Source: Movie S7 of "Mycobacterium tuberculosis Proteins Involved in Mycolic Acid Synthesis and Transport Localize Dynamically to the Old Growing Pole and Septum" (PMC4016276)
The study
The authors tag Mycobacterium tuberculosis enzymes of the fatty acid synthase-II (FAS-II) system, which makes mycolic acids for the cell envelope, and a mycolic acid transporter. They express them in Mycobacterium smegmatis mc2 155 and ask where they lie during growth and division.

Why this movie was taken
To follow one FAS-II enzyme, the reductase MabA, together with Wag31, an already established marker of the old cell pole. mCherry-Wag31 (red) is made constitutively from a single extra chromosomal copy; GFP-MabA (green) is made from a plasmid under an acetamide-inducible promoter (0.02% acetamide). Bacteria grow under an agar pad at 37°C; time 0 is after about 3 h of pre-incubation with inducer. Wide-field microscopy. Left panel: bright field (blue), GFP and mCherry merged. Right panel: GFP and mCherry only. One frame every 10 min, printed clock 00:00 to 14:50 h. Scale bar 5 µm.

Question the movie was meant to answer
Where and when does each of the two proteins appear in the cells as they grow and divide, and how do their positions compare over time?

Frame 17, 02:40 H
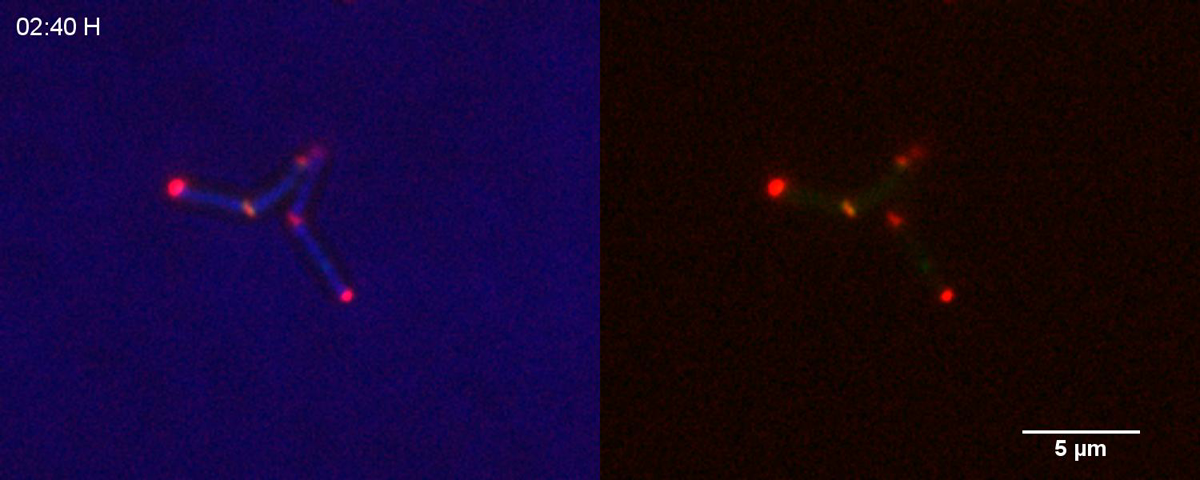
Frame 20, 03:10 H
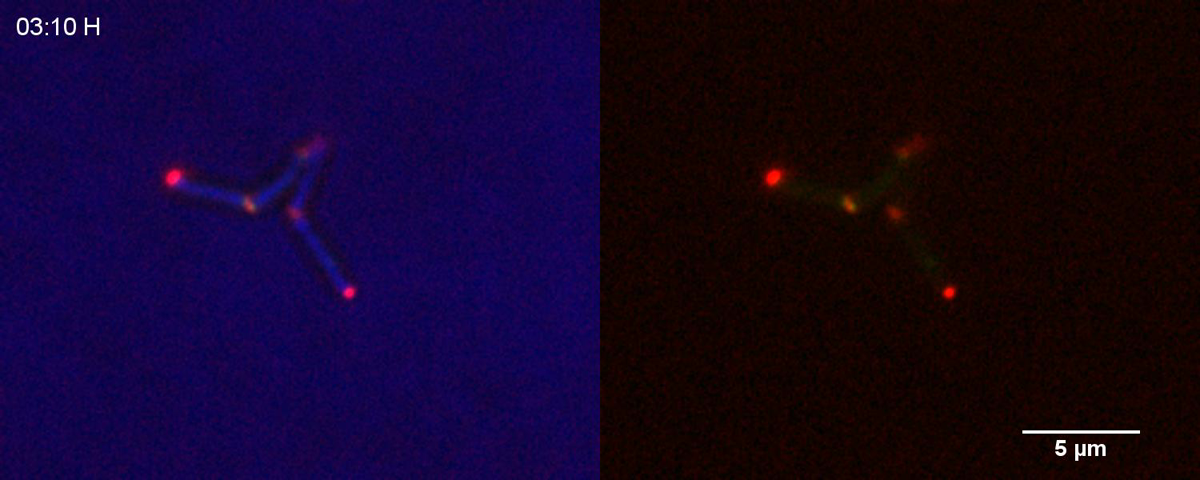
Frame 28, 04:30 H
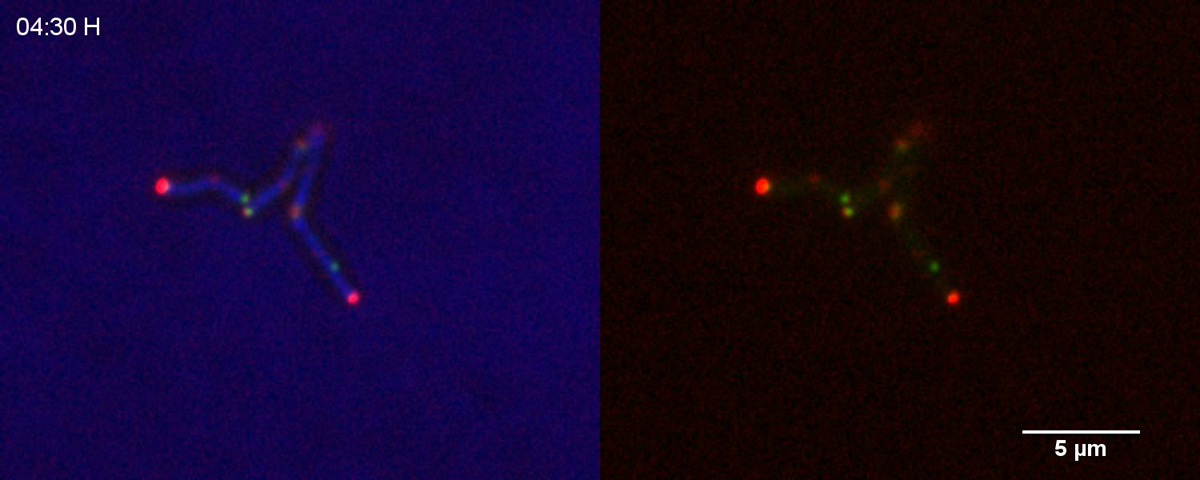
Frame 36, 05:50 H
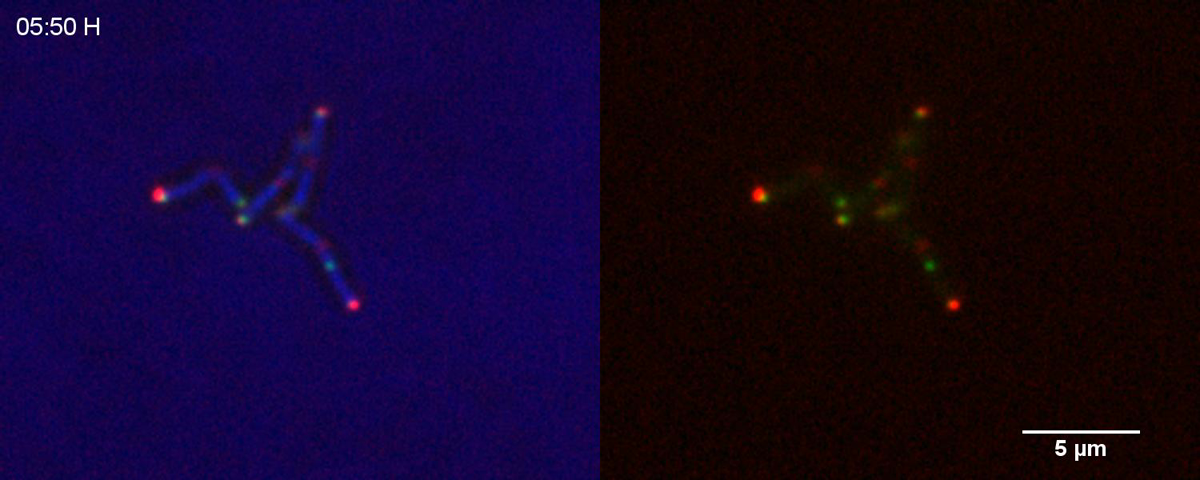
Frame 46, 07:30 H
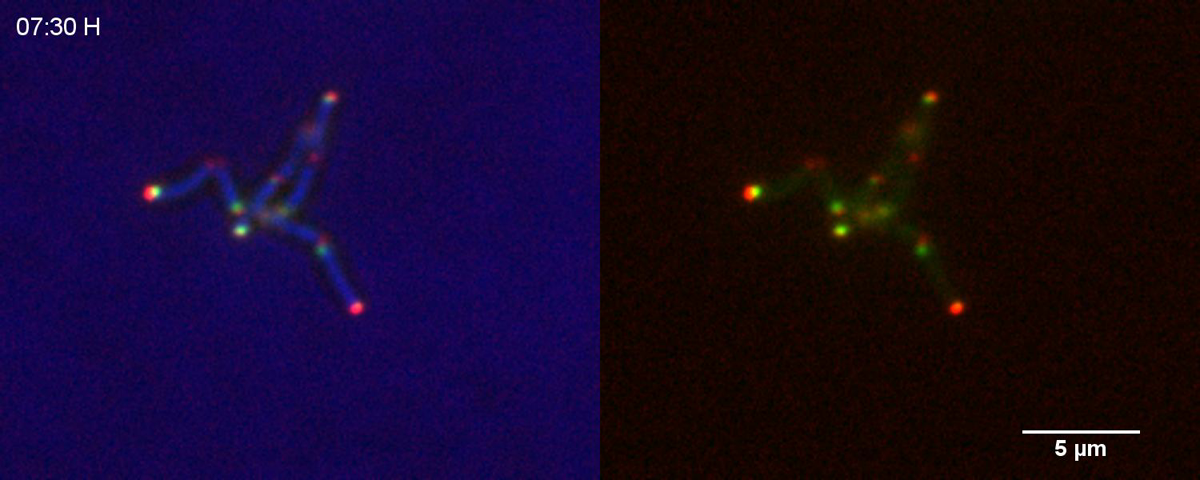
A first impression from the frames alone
A Wag31-free MabA focus forms away from the pole, relocates beside a Wag31 site and ends as a MabA-rich young tip. In frames: a MabA focus without visible Wag31 is clear by 02:40 and holds about 0.9 µm from internal Wag31. It lies within about 0.4 µm by 07:10, gains a weaker MabA partner across that Wag31 by 08:20, and lies at a rod end by 12:50. This differs from the Wag31-first order at the first cell's septum. Inference: a preformed MabA assembly may be captured by a maturing division site. Alternatives: an expression aggregate trapped there, or one focus fading as another forms between frames.

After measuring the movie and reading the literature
One enzyme cluster forms off-site, then joins septum
In one cell of a growing mycobacterial colony (1 of 6 internal sites followed), a bright cluster of a tagged cell-wall enzyme appeared well away from the division-site marker, stood about 0.9 µm off for over two hours, then came to lie beside it and ended at a new cell end; whether it is a working complex or a protein clump is untested.

The limits come first. This is one event, at 1 of 6 internal sites in Movie S7 and in 0 of 5 other movies opened, and no test of its cause can be run on the file.

Mycobacteria grow from their ends; Wag31 marks the old pole and later the division site. The source paper says the enzyme MabA first appears at the septal pole. At five sites in this movie that fits: MabA arises at or beside Wag31. In one sister cell it does not.

There a green spot with no red above background is clear at 02:40, about 1.5 µm from the old pole. Wag31 appears in the cell's interior only from 04:30. The two stay 0.93 ± 0.05 µm apart in frames 35-41. The gap then reads 0.89, 0.82, 0.73 and, at 07:10, 0.38 µm, and stays short. The last step exceeds the noise; the small steps before it do not.

Did the spot move, or did one vanish as another formed? In frame 44 the old place is at background; in frame 43 the new place was empty. Compared with four control foci, 81-90% of the light is present in frame 44 and 76-95% in frame 45. That favours movement. Against it, the new spot is dimmer and wider for about an hour and later stays somewhat low relative to the septal controls, which a fresh septal accumulation could also give. Ten-minute frames cannot settle this. From 08:20 a weaker MabA spot lies across the Wag31, and the pair part to about 1.3 µm as two tips.

A second spot that I had judged Wag31-free by eye, in the left rod, carries weak red when measured, so it is not a repeat. In the InhA movie a spot grows beside a division site and another sits apart from Wag31, but neither travels. GFP alone forms no foci.

The paper partly holds the finding: Figure 5 draws the lone dot and later places it at the septum. The text says instead that bacterium 2 showed exactly the same dynamics with a delay, which is not so for this focus. Figure 4 suggests off-pole MabA foci are uncommon.

I favour a passive account (about 45%): an over-produced MabA body slipping into space at the division site, in line with nucleoid-driven placement of aggregating proteins in E. coli and the lack of MabA-Wag31 binding. The authors argue against inclusion bodies, and capture of a working complex remains possible. What is seen is the change of position; the mechanism is inference.

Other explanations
(1) Functional FAS-II assembly actively captured by the maturing site: about 22%. For: stays 0.2-0.4 µm from Wag31 after arrival; partner forms. Against: one event, no known tether, MabA fusion activity not tested. (2) Old focus dissolves and a new one forms at the septum between frames: about 23%. For: 10 min gap; dimmer, wider spot in frames 44-49, as a fresh, spread septal accumulation would also look; MabA forms at septa locally at 5 of 6 sites; light not wholly conserved. Against: old focus bright in frame 43 (no fading), no frame with both, 76-95% of light present within 20 min. (3) Focus, projection or drift artefact: about 5%. Against: positions measured within the cell; pole and Wag31 spots steady; bright-field sharpness unchanged (1.49, 1.48). (4) Marks an abandoned division site: about 5%; no Wag31 or bend seen there.

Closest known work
PMC4016276 (opened; nearest, the source): same cell drawn in Fig 5; does not describe the off-site start, timing or move. PMC4123723 (opened, passages): aggregating GFP-tagged E. coli proteins reach poles, consistent with aggregation plus nucleoid occlusion; GFP alone does not localize. Same kind of placement; differs in organism, and the passages read do not describe arrival of a formed focus at a septal marker. Search openings only, not opened: PMC5966378 (DnaK-substrate complexes polar by nucleoid exclusion, E. coli), PMC4109909 (mycobacterial DnaK in folding), PMC9014085 (a FAS-II-interacting protein in M. smegmatis). What is left as new: one timed case of a MabA focus preceding its Wag31 site and joining it.

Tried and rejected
The other 5 internal sites in S7: cell 1 septum, red and green both by frame 6, co-located, red far stronger; cell 2 first septum, red by frame 6, green at frame 18; left rod first site, red at frame 24, green at frame 57; upper middle cell, green 0.2-0.3 µm from red at frames 44-46, drifting to about 0.45 µm, no long approach. Left rod second focus (frames 76-90): I first took it as Wag31-free by eye, but measured red beneath it is 30-40 against 18-20 from frame 78, with a red peak about 0.1 µm away, so it is not a second Wag31-free case; green may lead by at most 20 min. S8 hinge: GFP-InhA grows beside a faint red site with a weaker partner; end state similar, no journey. S8 nearest-red numbers discarded because displayed red peaks coincide with bright green. S9, S10 mainly diffuse.

